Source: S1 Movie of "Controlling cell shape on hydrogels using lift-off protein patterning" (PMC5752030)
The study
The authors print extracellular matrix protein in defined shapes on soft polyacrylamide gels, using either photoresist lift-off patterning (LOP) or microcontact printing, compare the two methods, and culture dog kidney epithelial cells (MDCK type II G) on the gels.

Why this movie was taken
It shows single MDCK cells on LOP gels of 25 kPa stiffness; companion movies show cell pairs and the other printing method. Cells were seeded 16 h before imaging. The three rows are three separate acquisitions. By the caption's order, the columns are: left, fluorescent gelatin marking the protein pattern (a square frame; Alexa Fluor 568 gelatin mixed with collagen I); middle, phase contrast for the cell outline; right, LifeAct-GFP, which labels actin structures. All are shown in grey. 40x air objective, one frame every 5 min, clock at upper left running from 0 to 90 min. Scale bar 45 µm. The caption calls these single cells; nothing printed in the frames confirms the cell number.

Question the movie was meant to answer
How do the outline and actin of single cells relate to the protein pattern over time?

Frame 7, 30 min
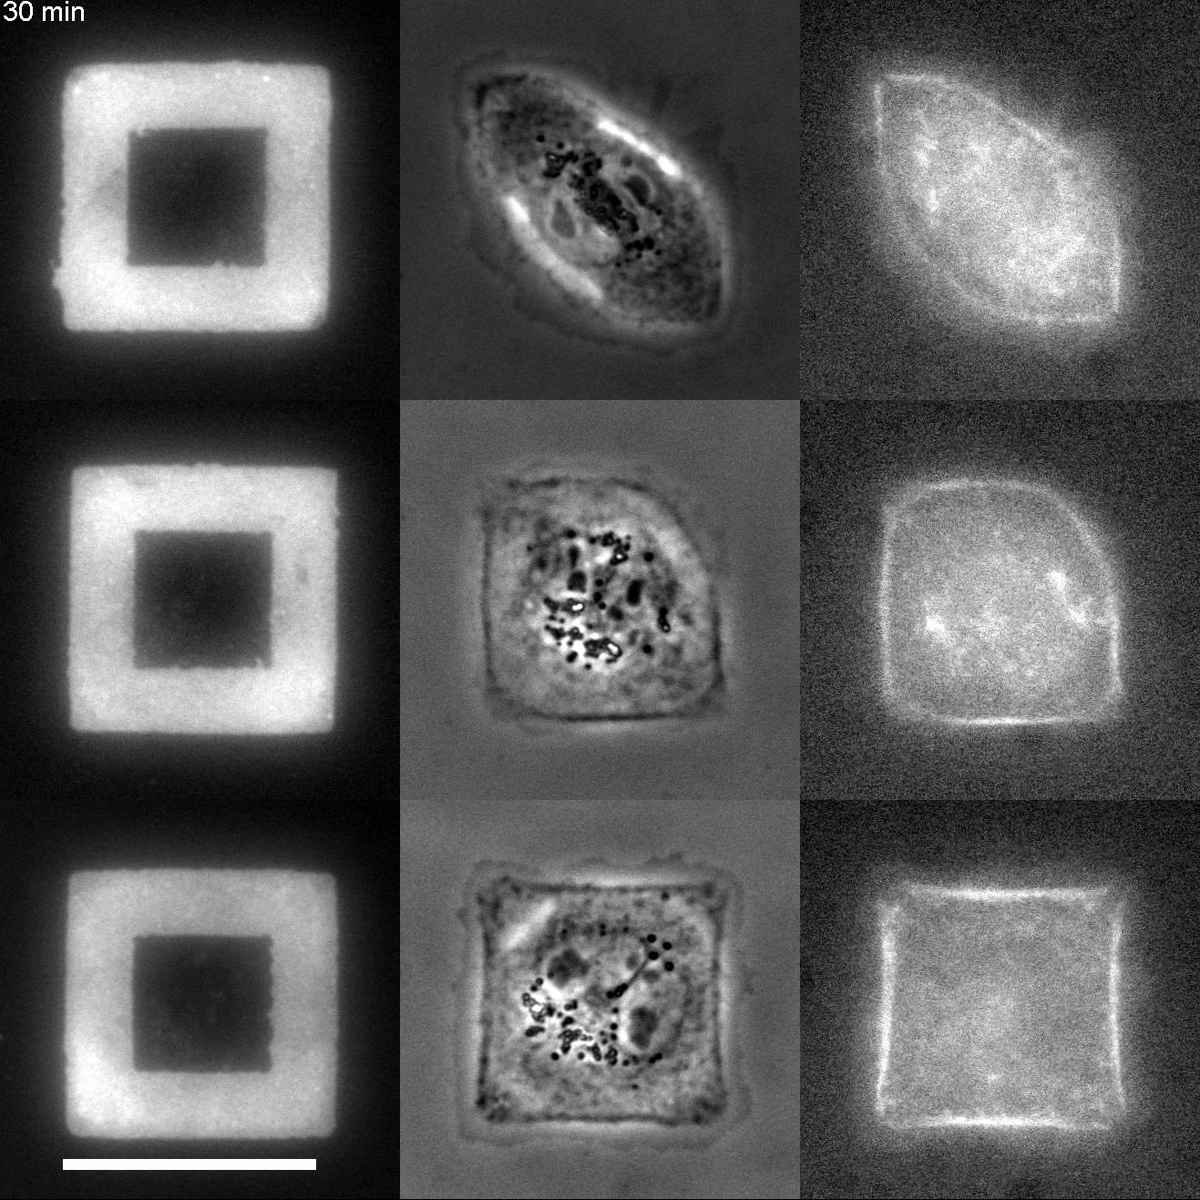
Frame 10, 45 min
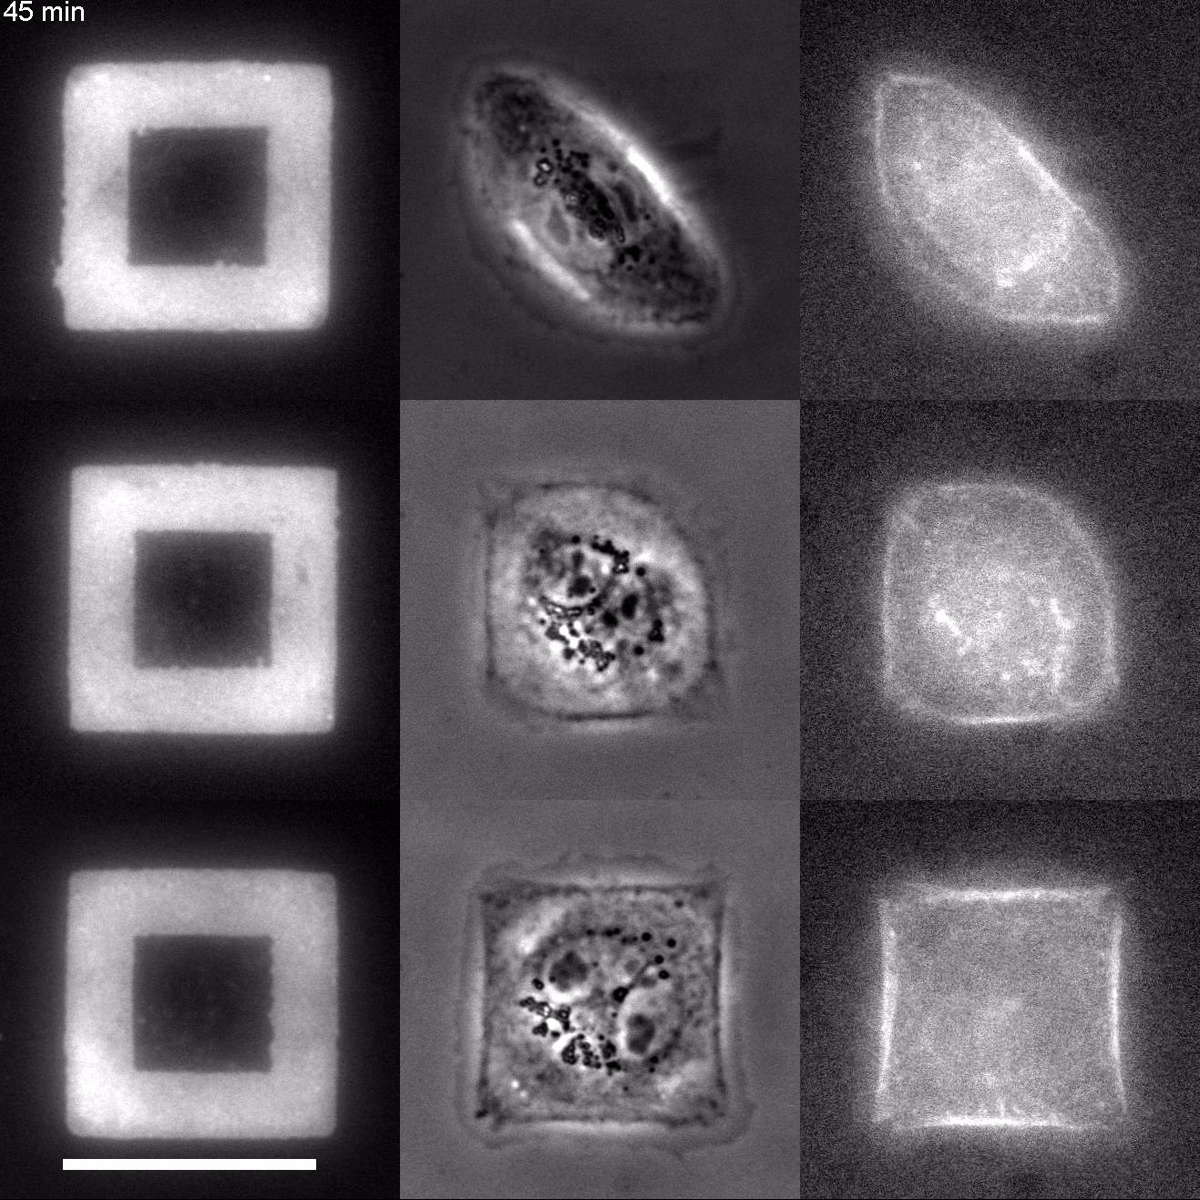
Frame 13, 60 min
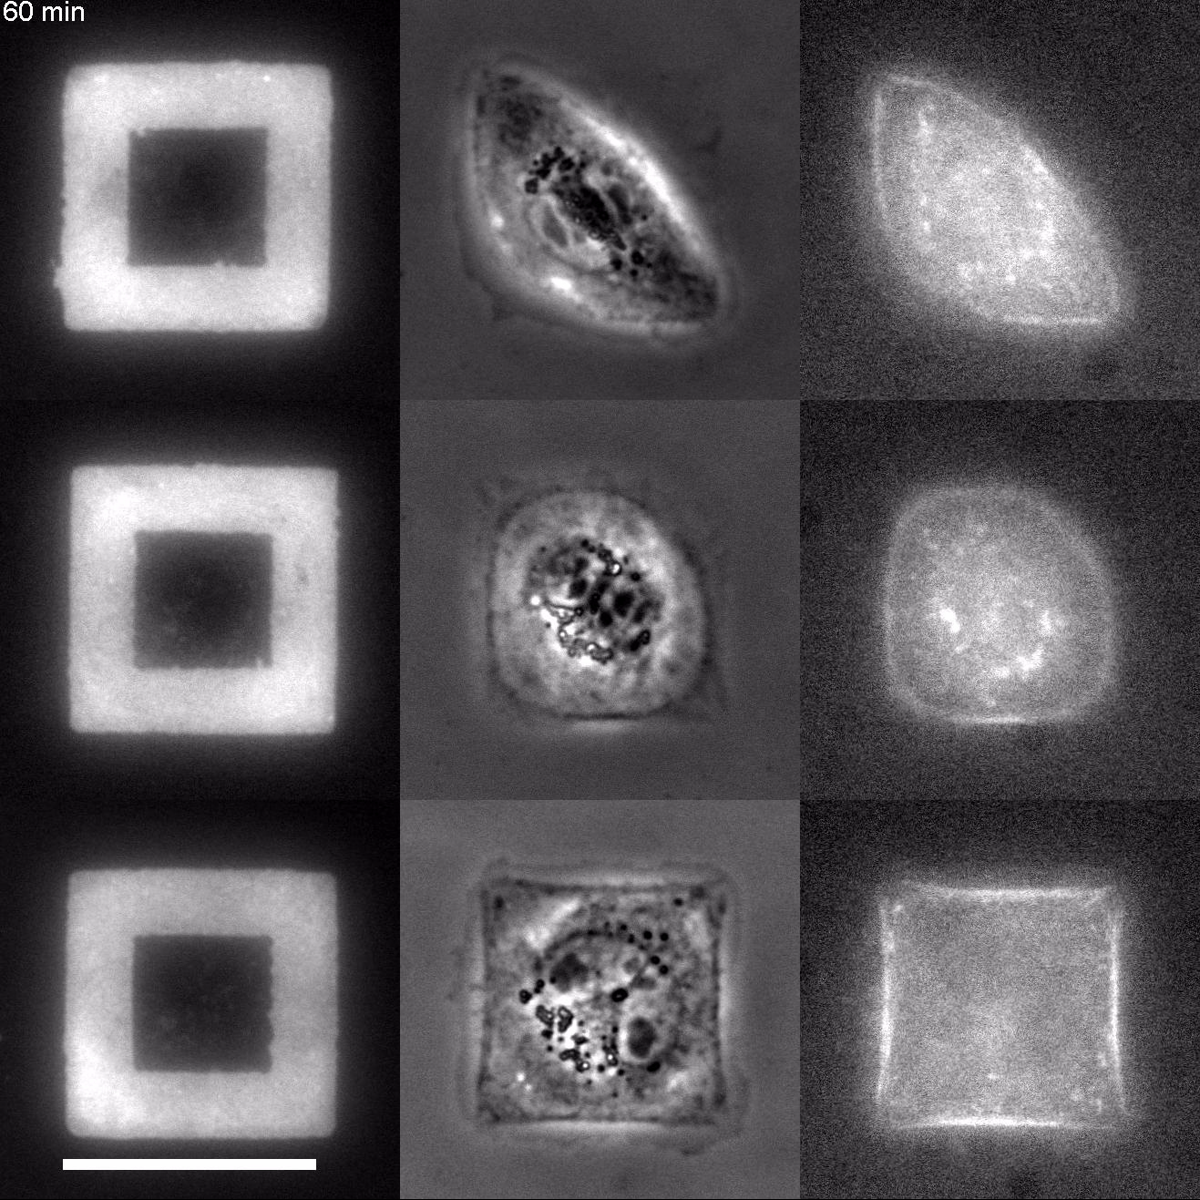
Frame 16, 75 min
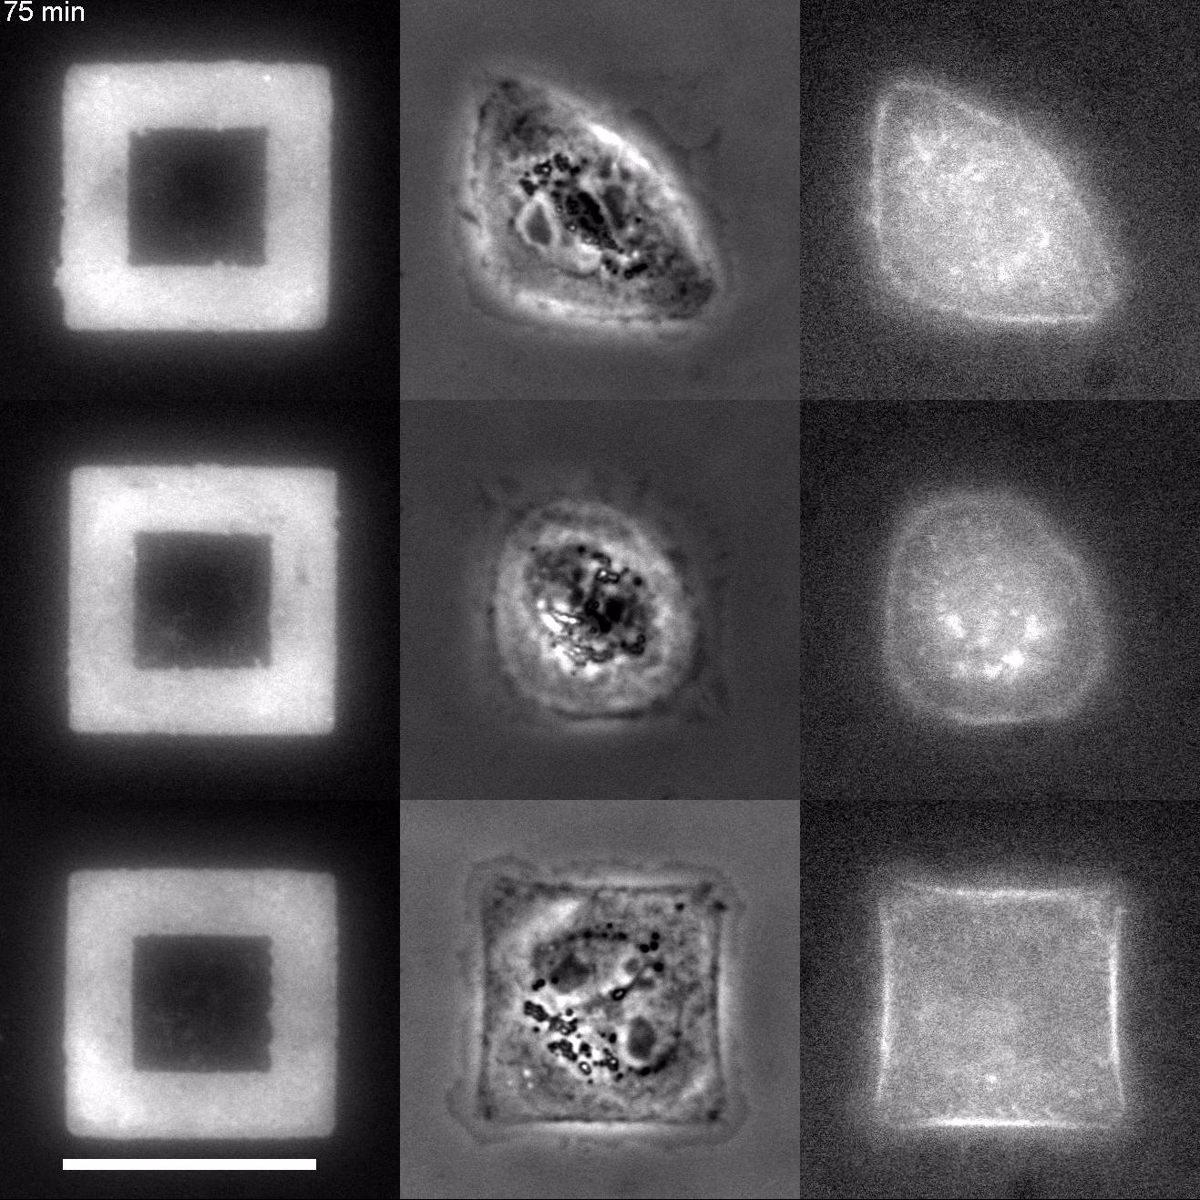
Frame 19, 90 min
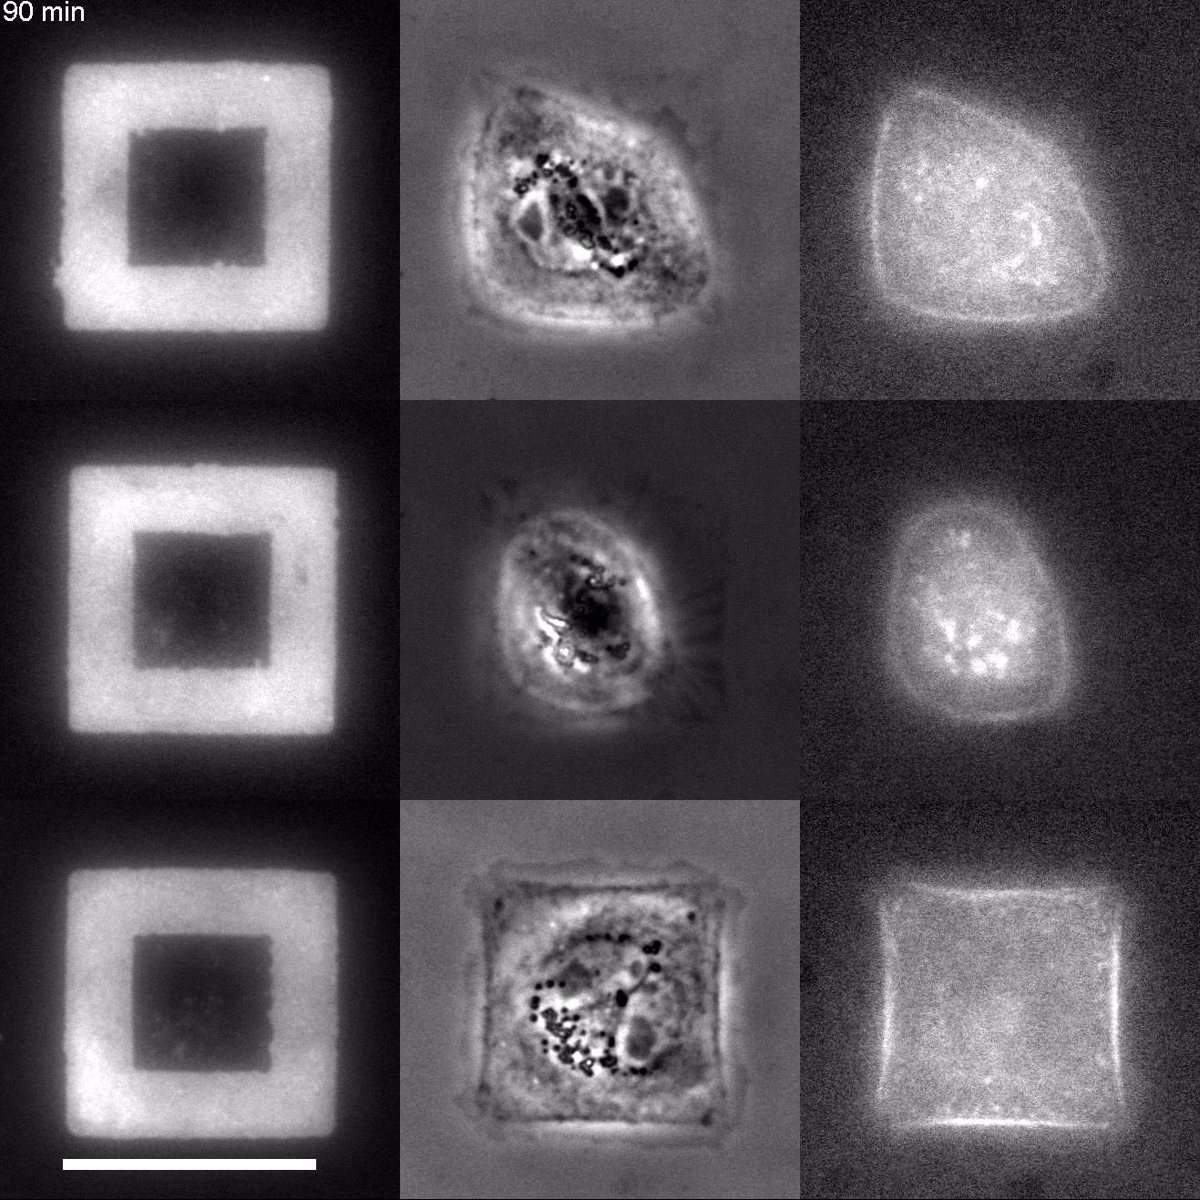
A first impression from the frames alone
Cell trades corners at nearly constant area instead of filling the frame. Seen: from about 55 min the flank swells into the corner that was bare at 0 min and gains a curved LifeAct rim. Over the same period, mainly after 75 min, both long-held ends draw back and blunt. My earlier notes put the actin-marked area near 1,600 µm² throughout. Known: membrane tension can inhibit protrusion at a distance in neutrophils (PMC4900667). Inference: a limit on spread area, set by membrane tension, cortical supply or total adhesion, may let the cell choose which corners it occupies but not how many. The gain begins before the ends clearly retreat, so protrusion may come first. One cell cannot exclude coincidence.

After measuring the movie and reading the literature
Cell shifts corners while its area falls first
One of six single cells on square protein frames shrank by about a quarter, then spread into an emptier corner while drawing back from two held corners, but its area was not constant and the withdrawal began before the new spreading.

What cannot be tested comes first. Nothing in these movies reads polarity, adhesion strength or membrane tension, so no cause is tested. The one coupling test available, lower-left gain against held-corner loss, is null (permutation p 0.08 at best over four lags).

What is seen, in 1 of 6 single cells, is a change of corners. At 0 min the top cell held the upper-left and lower-right corners of a square protein frame and filled the other two poorly. The lower-left quadrant stayed near 300 µm² for 50 min and reached 484 µm² by 90 min; phase texture agrees. The two held corners blunted, most plainly after 75 min.

The idea of nearly constant area fails. Area fell by a quarter in 50 min, from 1,822 to 1,368 µm², rose to 1,486 by 75 min and ended at 1,469. Twelve threshold settings agree on each direction. Ground covered and left shows the same: +37/-491 µm² in the first 50 min, +173/-56 in the next 25, and near balance only in the last 15. Most of the early loss was at the upper right, and it bought no new corner. The lower-right corner also lost about 100 µm² before the lower left gained.

A fixed ceiling on spread area, with protrusion forcing release, is therefore not supported. I favour a loosely held cell that narrows and then shifts across a frame it does not fill. Against my own reading, the early outline drift is almost wholly what the losses alone would give, so it does not show migration. The granules move about 8.6 µm the same way, but that track is noisy and granules shift in other cells too. Contraction or imaging stress with a later rebound is a real rival: two of the six cells lose about half their area. Two hold their frames. One microcontact-print cell gains first and loses later, so it is not a repeat.

The source paper discusses pattern following and lamellipodia beyond the edge. Its Fig 5A seems to show this cell, cropped to one corner and ending at 60 min. The other figures and tables opened concern printing, gels or other cells.

The nearest known work, a model, already has a single cell on an over-large square circulating among its corners (PMC4824460). Corner-directed lamellipodia are established in fibroblasts; tension-limited fronts in neutrophils. What is left is one measured MDCK example. Interest is low.

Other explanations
1. Area cap (membrane tension, cortex or adhesion supply) with protrusion causing release, the first reader's: about 8%. FOR: area varies by only about 10% after 50 min, with LL +179 against UL+LR -115 µm²; LL gain against held-corner change at +10 min has r = -0.37. AGAINST: that r has one-sided permutation p = 0.08, uncorrected over 4 lags (n = 16), and lag 0 is r = 0.11; the cell held 1,822 µm² earlier; the early loss bought no corner; withdrawal precedes gain; over 15-min steps the two under-filled corners, UR and LL, rise and fall together (r = 0.93, overlapping steps sharing a trend), not in competition.
2. Release first, letting LL spread: about 12%. FOR: order. AGAINST: LL did not respond for about 50 min; no tension readout.
3. Contraction or imaging stress with partial detachment, LL gain a rebound: about 22%. FOR: the first 50 min are nearly pure loss; S1 row 2 falls 2,031 to 1,016 and S3 row 3 1,760 to 931 µm²; halos brighten as the cell narrows. AGAINST: S1 row 3 and S3 row 1 are stable under the same kind of imaging; LL grows well beyond its starting area (301 to 484 µm²).
4. Binucleate cell or hidden pair: about 3%. FOR: two nucleus-like bodies in phase. AGAINST: no bright LifeAct junction as in S2 and S4.

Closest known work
Nearest: PMC4824460 (opened). Cellular Potts model; a single cell on a square too large to be covered finds no stable position and oscillates around the corners until it divides (target area 1,000 µm² for MCF10A). Same: under-filled square, serial corner occupation. Differs: simulation, other cell line, no measured exchange. Left as new: one measured MDCK example on a 25 kPa frame, with the area falling first.
PMC3237434 (opened): fibroblasts on 900-2,500 µm² squares extend PDGF-driven lamellipodia at corners. Differs: stimulus, cell type, no release reported in the passages read.
PMC4900667 (opened): membrane tension limits actin assembly and competing fronts in neutrophils. Differs: cell type, no adhesive corners.
PMC7153896 (abstract excerpt only): quasi-periodic pole-to-pole movement on short microlanes.

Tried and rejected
Constant area: rejected with Otsu and half-maximum, three relative cut-offs, 12 fixed settings and phase texture. Centroid drift as early sign of migration: my first reading, withdrawn, since losses alone nearly reproduce it. Gain-release coupling: permutation p 0.67, 0.61, 0.08, 0.18 at lags 0, 5, 10, 15 min. Pattern drift and repeated frames rejected. First relative mask dropped the UL tip, so closing was added. Area measure detects known cases: shrinking S1 row 2, stable row 3.

